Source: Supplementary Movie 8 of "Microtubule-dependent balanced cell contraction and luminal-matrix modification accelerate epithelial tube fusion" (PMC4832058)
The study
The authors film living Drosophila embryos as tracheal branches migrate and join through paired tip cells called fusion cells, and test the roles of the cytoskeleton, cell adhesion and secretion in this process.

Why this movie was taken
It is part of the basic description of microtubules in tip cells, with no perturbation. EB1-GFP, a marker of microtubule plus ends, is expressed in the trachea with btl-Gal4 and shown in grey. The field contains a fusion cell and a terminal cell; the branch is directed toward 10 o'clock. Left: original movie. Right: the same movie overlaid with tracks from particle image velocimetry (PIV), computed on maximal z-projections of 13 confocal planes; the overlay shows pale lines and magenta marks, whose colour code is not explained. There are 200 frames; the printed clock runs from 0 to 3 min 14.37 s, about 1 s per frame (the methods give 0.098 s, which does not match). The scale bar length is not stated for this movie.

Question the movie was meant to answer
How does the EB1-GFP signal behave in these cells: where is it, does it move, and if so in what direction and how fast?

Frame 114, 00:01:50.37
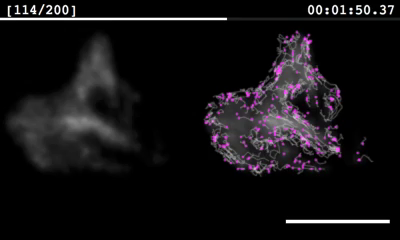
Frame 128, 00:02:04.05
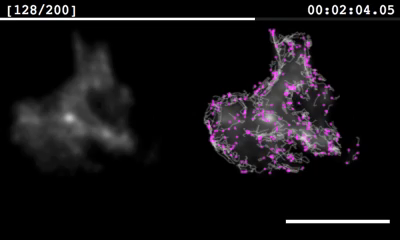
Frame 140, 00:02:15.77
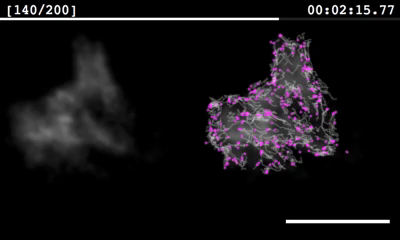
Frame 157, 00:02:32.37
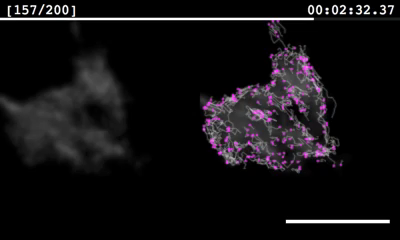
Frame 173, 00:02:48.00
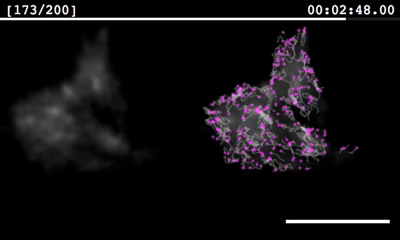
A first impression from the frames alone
A persistent hub of EB1-GFP that brightens almost in place and sometimes sends signal forward. Frames show a compact maximum near one site at frames 120 and 128, again near 148, at 165-173, and at 188. Several of these are followed by enrichment nearer the front. From established knowledge, EB1 marks polymerizing plus ends, so repeated brightening at a fixed place suggests local initiation or convergence of growth. Inference: it may be a microtubule-organizing site (a centrosome or an apical/luminal nucleation site), or a junction of bundles, close to the lobe's base. Thick cytoplasm at the junction is the main alternative.

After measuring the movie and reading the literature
Growing-microtubule signal brightens intermittently at a mid-cell junction
In one migrating fly airway tip, a marker of growing microtubule ends brightened four times at a mid-cell junction; two of these bursts followed signal arriving from the rear, one was ambiguous and one appeared without a visible incoming packet, so the spot is not shown to be a place where microtubules start.

Airway tip cells of the fly embryo grow their microtubules forward from a proximal organising centre. The first reader saw EB1-GFP brighten repeatedly where the lobe, rear route and main mass meet, and suggested local initiation or convergence.

First, the limits. A centriole or minus-end marker, a membrane marker and the unprojected stacks are all missing, so origin and depth cannot be tested. Everything rests on one field and four bursts. When each burst is tested alone, only 1 of 4 (frame 187) passes the ordered arrival test; the frame-149 burst shows no ordered packet from the rear, and frame 120 scores higher in reverse order. Five of six tracks at the site begin near it.

What is seen: the spot is real but intermittent. It holds 22 of 89 strongest maxima after frame 111 and 1 of 111 before. After drift correction there are bursts at 120, 128, 149 and 187, at 2.7-3.7 times the cell mean. The rear bundle is bright more often, and the 163-174 event is elsewhere.

Pooled over time, the rear bundle leads the site by 2, 5 and 8 s with distance, though the farthest window does not pass its null. Of 12 directions around the site, only the two toward the rear lead above chance. In 2 of 4 bursts (120 and 187) the rear dims to 0.7-0.8 as the site brightens 1.5-1.6 times while the surrounding total rises only 5-12%. That is what redistribution of moving signal would give. A packet approaches burst 120 at about 22 um/min and then moves at about 9 um/min. Mean flow passes through without radial excess, unlike an idealised synthetic source. Forward spread is orderly after 120 and partly after 187.

I therefore favour a waypoint on a forward-growing bundle for at least those two bursts. Why signal slows and brightens there is not tested. Local initiation is not shown and not excluded: burst 149 fits it, and the paper's own tau movie shows the organising centre moving from about 21% to 54% of cell length, so a mid-cell position is possible. Projection thickness may add to the baseline.

The one other EB1 movie shows an elongated band and no discrete spot, at slower sampling.

The source paper reports the forward flow in Fig. 4c and the organising centre in Figs 1d and 4a,b and Supp Fig. 1. Terminal-cell centrosomal arrays are known. Only the timing of the spot is left as new, and it is mostly what that architecture would give. EB1 with a centriole marker in full stacks would settle it.

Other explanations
1. A microtubule-organising centre in the fusion cell at the site (about 25%). For: burst 149 rises locally; 5 of 6 tracks start near; the MTOC moves along the cell in the paper: on-screen MTOC position in Movie S2 goes from about 21% at 19 min to 54% at 39 and 59 min (Fig. 1d). So a mid-cell MTOC is possible. Against: no radial excess; rear lead in the pooled data; before contact the centriole marker lies near the stalk boundary (Fig. 4a,b). No membrane marker here, so the cell's boundaries are not known.
2. Thickness, focus, movement or chance (about 15%). For: one channel, maximum projection, dimming of about a third and drift of several pixels; four bursts in one cell; 128 is a weak rise. Against: 2.7-3.7x cell mean for 5-10 s, with direction-specific lag and opposite rear change at 120 and 187. Thick cytoplasm may raise the baseline.
3. Terminal-cell centrosome pair or luminal nucleation (about 5%). For: known in terminal cells (PMC7661041); divergence is highest near (84-92,112-120). Against: that is a fork in the flow, which alone gives divergence; the neck is below the null and the lobe, marginal (0.34 against 0.31), leads instead of follows.

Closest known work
Nearest, opened: PMC4832058 (source). Same: proximal MTOC and forward EB1 flow in the same cell and movie. New: only the intermittent bright spot and its timing relative to the rear bundle. PMC7661041 (opened by keyword): terminal-cell microtubules grow from an apical centrosome pair to the tip; different cell, no such bursts in passages read; it cites Ricolo 2016 and Gervais & Casanova 2010, not opened. PMC8253823 (opened by keyword): EB1-GFP comets leaving Cnn-positive salivary centrosomes; has the centrosome marker missing here. PMC6162459 (opened by keyword): review of tracheal apical MTOC. PMC8284659 (not opened, abstract only): Eb1 and axonal bundles, distant.

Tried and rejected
Duplicates and saturation. Uncorrected fixed windows, which understate late recurrence (redone in 31). Radial divergence with a synthetic, noise-free control. Births and deaths of tracks within 10 px: 5 and 3 in 112-200, 4 and 1 before; if taken at face value this favours local starts, but numbers are small and linking breaks elongated packets. 'Every burst comes from the rear' rejected by the per-burst test. Neck or lobe following: not supported. My earlier argument that the MTOC must be further back is weakened by Movie S2. The 158-164 speed of 49 um/min is a jump between objects and was discarded. Scale-bar detection failed, so scale comes from the montage and Fig. 4.

